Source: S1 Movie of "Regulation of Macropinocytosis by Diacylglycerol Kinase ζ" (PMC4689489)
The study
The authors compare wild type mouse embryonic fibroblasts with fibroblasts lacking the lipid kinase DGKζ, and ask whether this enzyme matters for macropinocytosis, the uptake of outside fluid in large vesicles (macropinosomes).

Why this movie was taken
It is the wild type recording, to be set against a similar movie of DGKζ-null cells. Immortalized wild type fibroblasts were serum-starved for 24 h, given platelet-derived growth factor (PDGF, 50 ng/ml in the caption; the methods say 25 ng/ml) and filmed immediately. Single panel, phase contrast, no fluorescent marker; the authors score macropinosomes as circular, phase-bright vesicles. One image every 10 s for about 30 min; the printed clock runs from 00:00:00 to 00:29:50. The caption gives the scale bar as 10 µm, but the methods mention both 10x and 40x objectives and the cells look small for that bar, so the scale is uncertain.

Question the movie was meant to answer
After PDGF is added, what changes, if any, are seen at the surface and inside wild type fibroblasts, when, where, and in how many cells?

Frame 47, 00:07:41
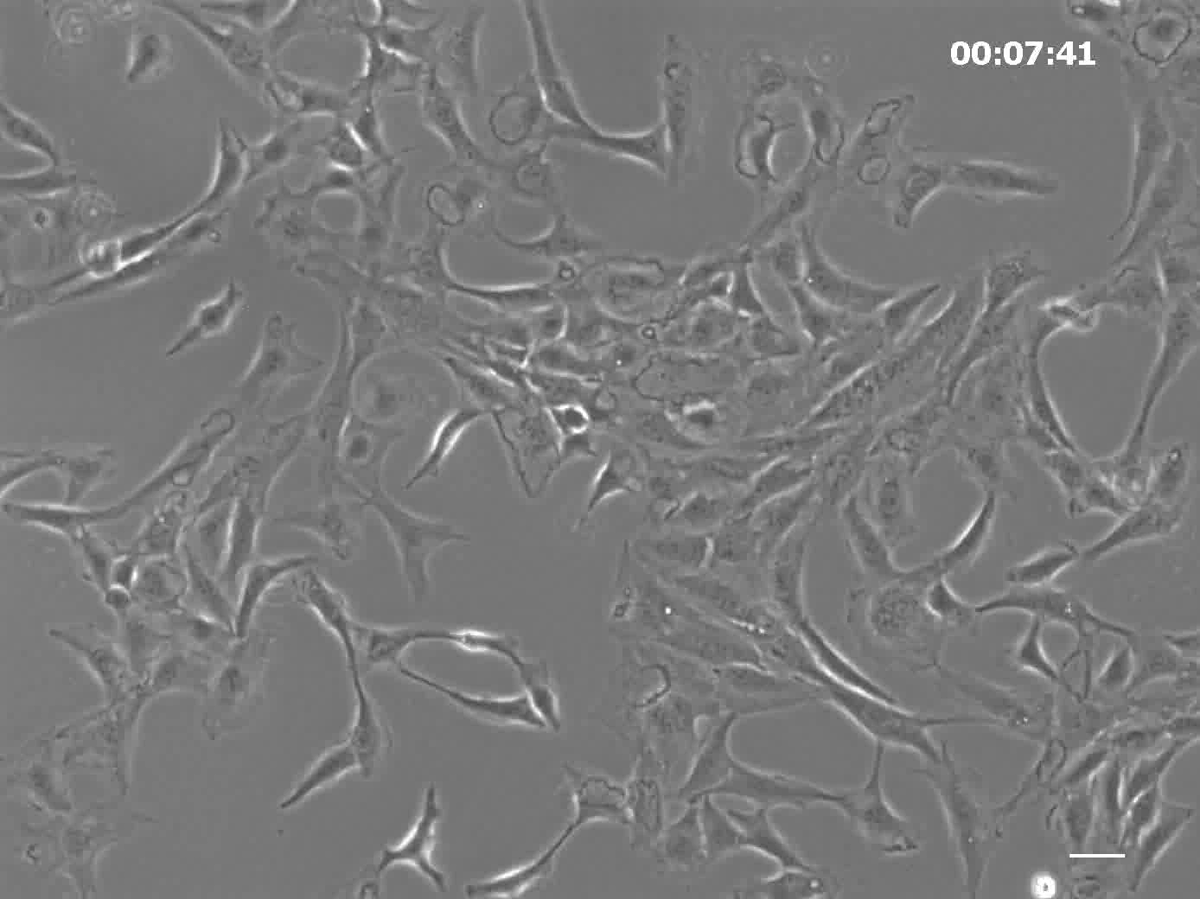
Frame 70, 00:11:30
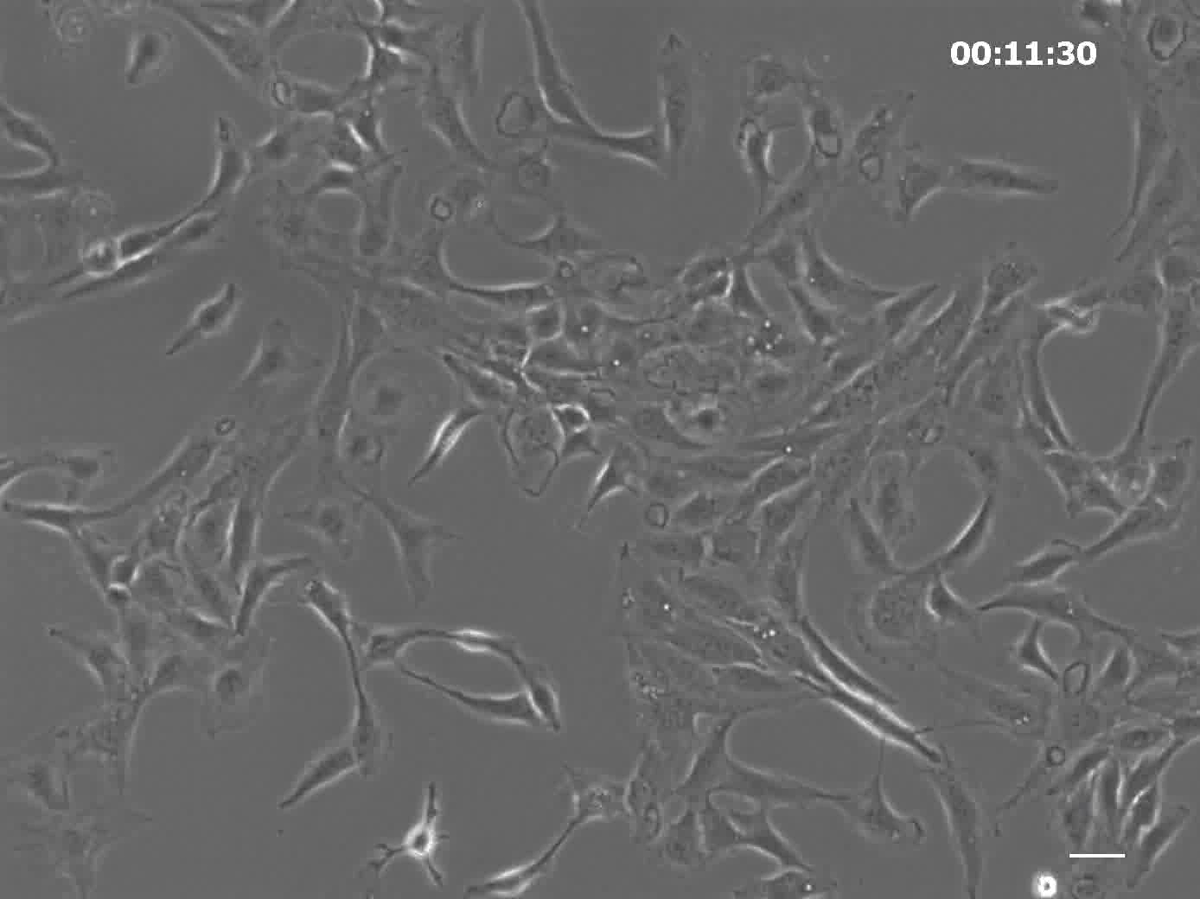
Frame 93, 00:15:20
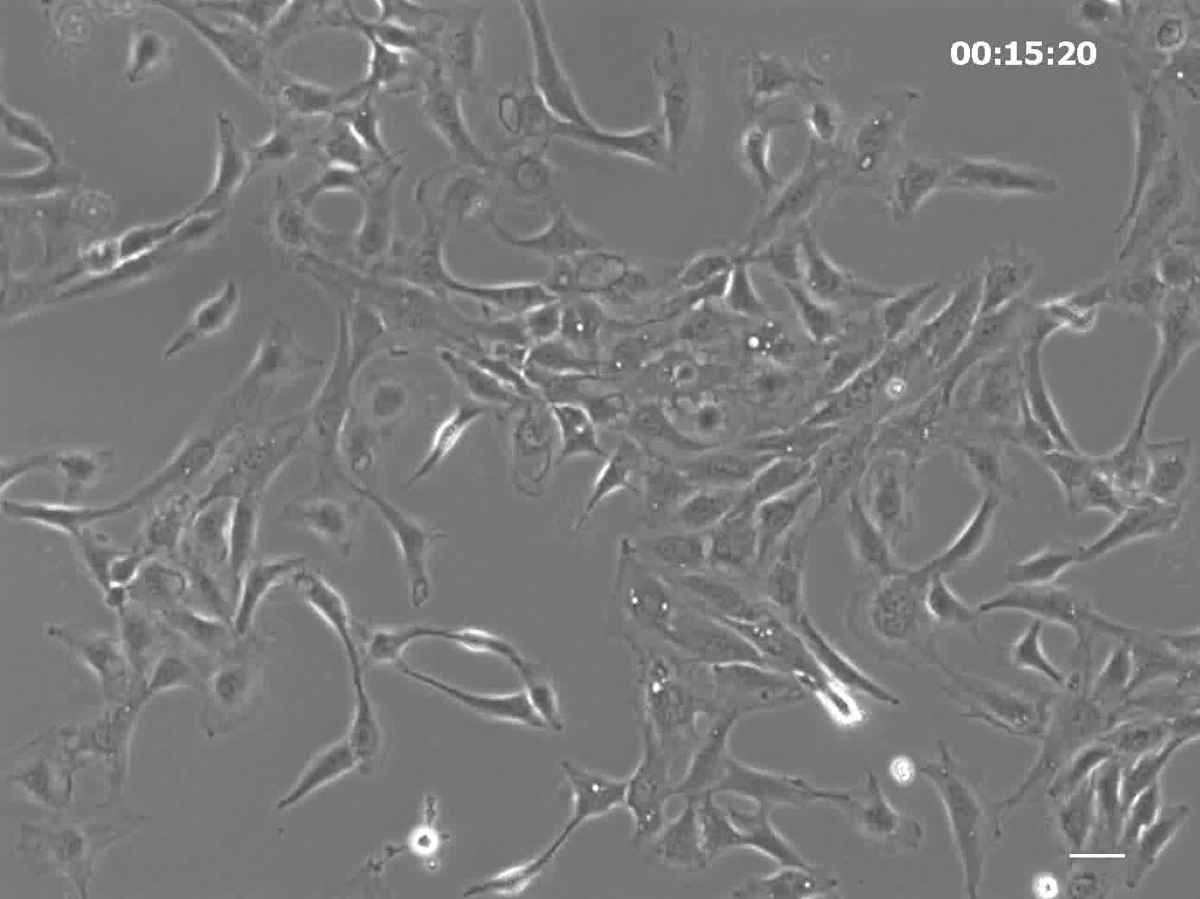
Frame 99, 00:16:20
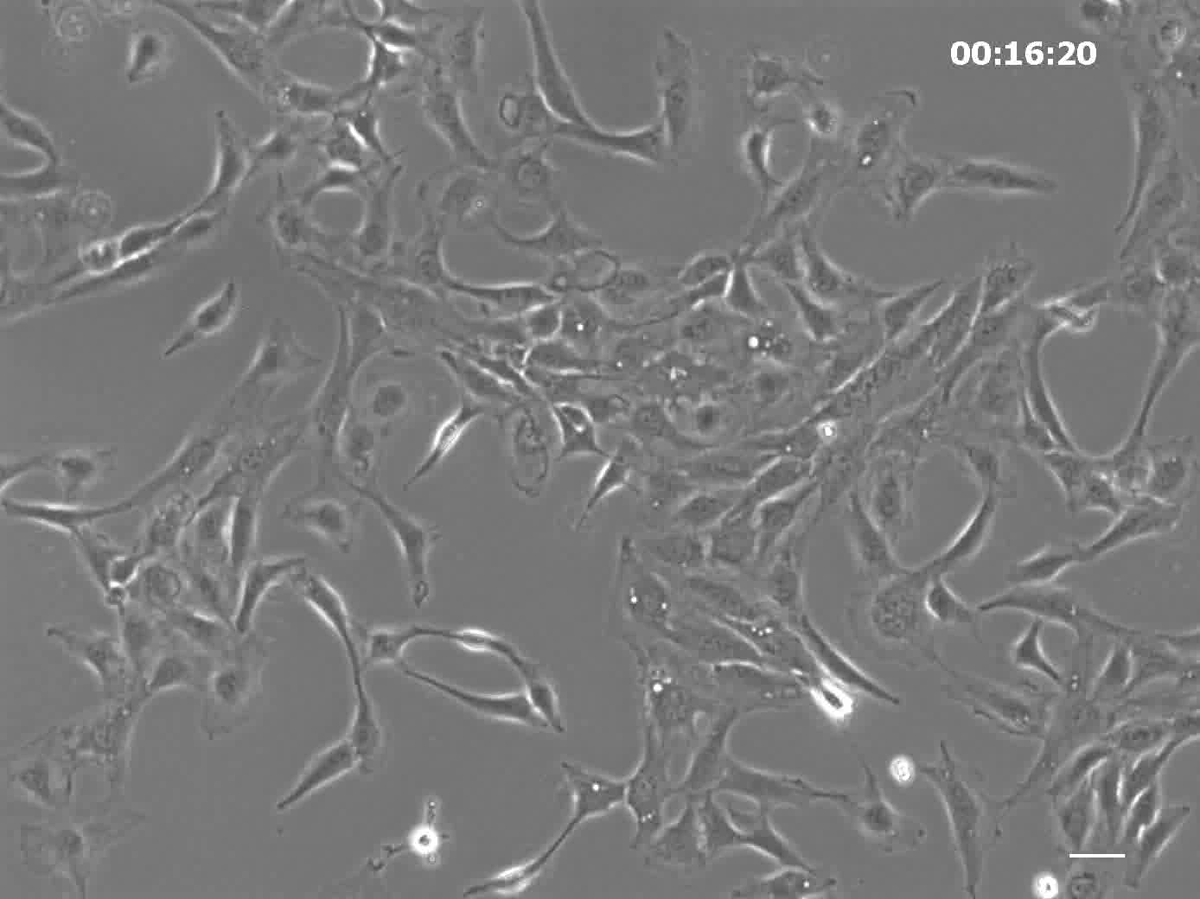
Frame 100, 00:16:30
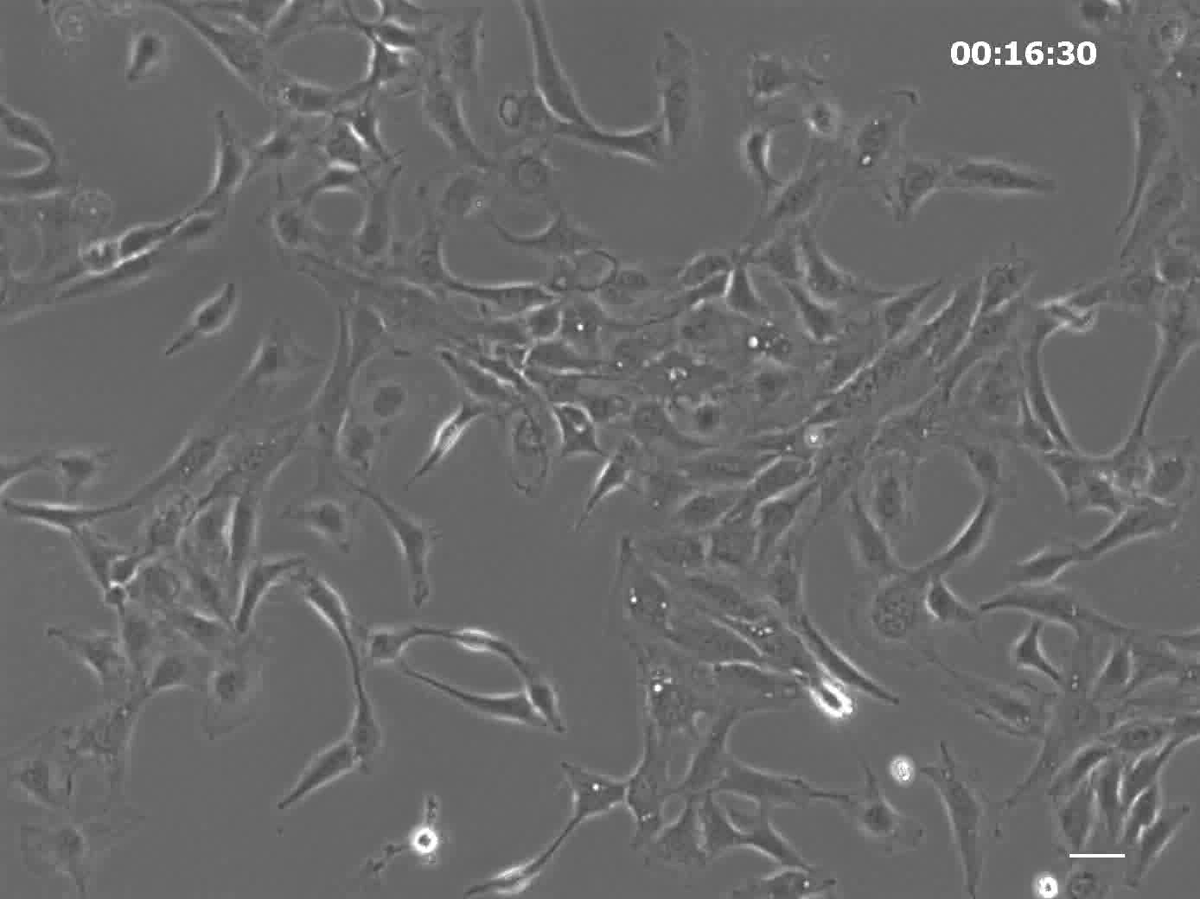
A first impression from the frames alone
A collapsed ruffle passes through a phase-dark knot for minutes before a bright vesicle appears there. Seen: the loop shrinks to a small ring by about 7:41, is a dark streak or knob at about 8:30-9:20, a pale cluster at about 11:00-12:00, and a distinct bright vesicle by about 13:30-15:20 that persists. The notes followed the collapse but not this outcome. The lag means a ring that seems to vanish without product may still yield a vesicle minutes later, which would bias the count of failed rings. Inference: the dark stage could be dense actin and folded membrane around small compartments, with the bright stage following actin loss, swelling or fusion.

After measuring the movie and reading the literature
Collapsing surface ring briefly darkens, then leaves vesicle
In one growth-factor-stimulated fibroblast, a dark ring of folded membrane closed into a dark knot for about half a minute, and about two minutes later a bright vesicle grew there, which is most likely the ordinary way such rings take up fluid.

The cause cannot be tested here: there is no actin marker or fluid dye in this recording. What can be checked is the order and timing of one event, and that partly contradicts the first reader.

A wild type fibroblast carries a long dark ruffle on its left side. The claim was a ring by 7:41, minutes of dark knot, then a bright vesicle. At every frame, the ruffle at 7:41 is an open hook, and the 'knob' at 8:30-9:20 is still that hook. A ring with a pale centre exists only at 10:00-10:40. The knot lasts about 30 s, 10:50-11:10. Brightness rises steadily from 12:40 and is strong by 13:50, and the vesicle persists to at least frame 140. Collapse to clear vesicle takes about two minutes.

Focus does not explain it: two other vesicles dim slightly and same-cell texture is flat. But pale spots lie at or beside the place before closure and during the knot. So there is no clean switch from dark to bright, and the vesicle may stem partly from earlier folding.

I then followed six collapse sites at full rate. All six end with a bright spot, but they were mostly chosen for having one, so this is no success rate. A solid dark knot appears in three of six. Five could be dated, with delays of about 40 s to 3 min. In the higher magnification wild type movie, two of three sites leave vesicles, seen in or beside the ruffle before it disperses; the third leaves none by frame 170. The null movie gave no usable ring, and the fluorescence movie cannot test phase brightness.

The source paper already shows this: Fig 1A, bottom, runs from a ruffle at 10:01 through a tangle to free vesicles at 14:51, and the text gives the stages and later merging. Fig 2 and S1 Fig are stills without timing. Elsewhere, dark actin rings collapsing to white macropinosomes are described, and actin-coated, squeezed new macropinosomes that round up and can fuse after uncoating. The inferred mechanism is known but untested in this cell.

The counting bias is weak. Scoring followed ruffles through recordings, so a delay of up to three minutes would mainly affect late closures (inference). Verdict: most likely ordinary macropinosome formation, with its dark stage overestimated from sparse stills. Only rough delays at five sites remain as new; low interest.

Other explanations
1. The vesicle arises from compartments already beside the ring before this closure (earlier folding of the same ruffle, or nearby organelles), about 0.1. For: pale peaks from frame 56 and during the knot; backward tracking before frame 69 jumps between them. Against: no object is seen travelling in from a distance; peaks stay within a few pixels after frame 69. 
2. Focus or brightness change, about 0.02. Against: reference vesicles and texture do not follow it. 
3. A distinct minutes-long phase-dark maturation stage, about 0.03. Against: target knot about 30 s; no solid knot at 3 of 6 sites; S2 vesicles visible while the ruffle is still present. 
4. Cell thickening or retraction adds to brightness: may contribute to the late rise, since the left edge turns bright from about frame 84 and the cell later rounds up; the first rise, frame 77, comes earlier. Not separated from explanation 1.

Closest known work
Nearest: PMC4689489 (opened), the source; Fig 1A shows the same sequence in another cell. Next: PMC5481797 (opened): dark rings in phase contrast match the actin peak, contract and collapse, and one or more macropinosomes appear as white spots. PMC8590015 (opened): new macropinosomes are actin-coated, squeezed and unable to fuse, then lose actin, round up and can fuse; covers the inferred mechanism, in other cells with fluorescence. PMC8355319 (opened): one ruffle area often gives several macropinosomes; under PI3K inhibition, closed-looking cups collapse; macrophages. PMC4179697 and PMC2966440 (opened): background. Left as new: only rough delays at 5 sites of one movie.

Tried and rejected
Automatic dark and bright curves for five sites: the dark peak often fell on later vesicle halos, so delays were read by eye. Backward tracking before frame 69 is ambiguous. A first noise window contained structure (0.17-0.18) and was not used. New bright spots, 45 in wild type against 6 in null, include debris and drifting cells and the fields differ in density; not used as a genotype result. No unselected census of all rings was made, so no success rate is claimed.

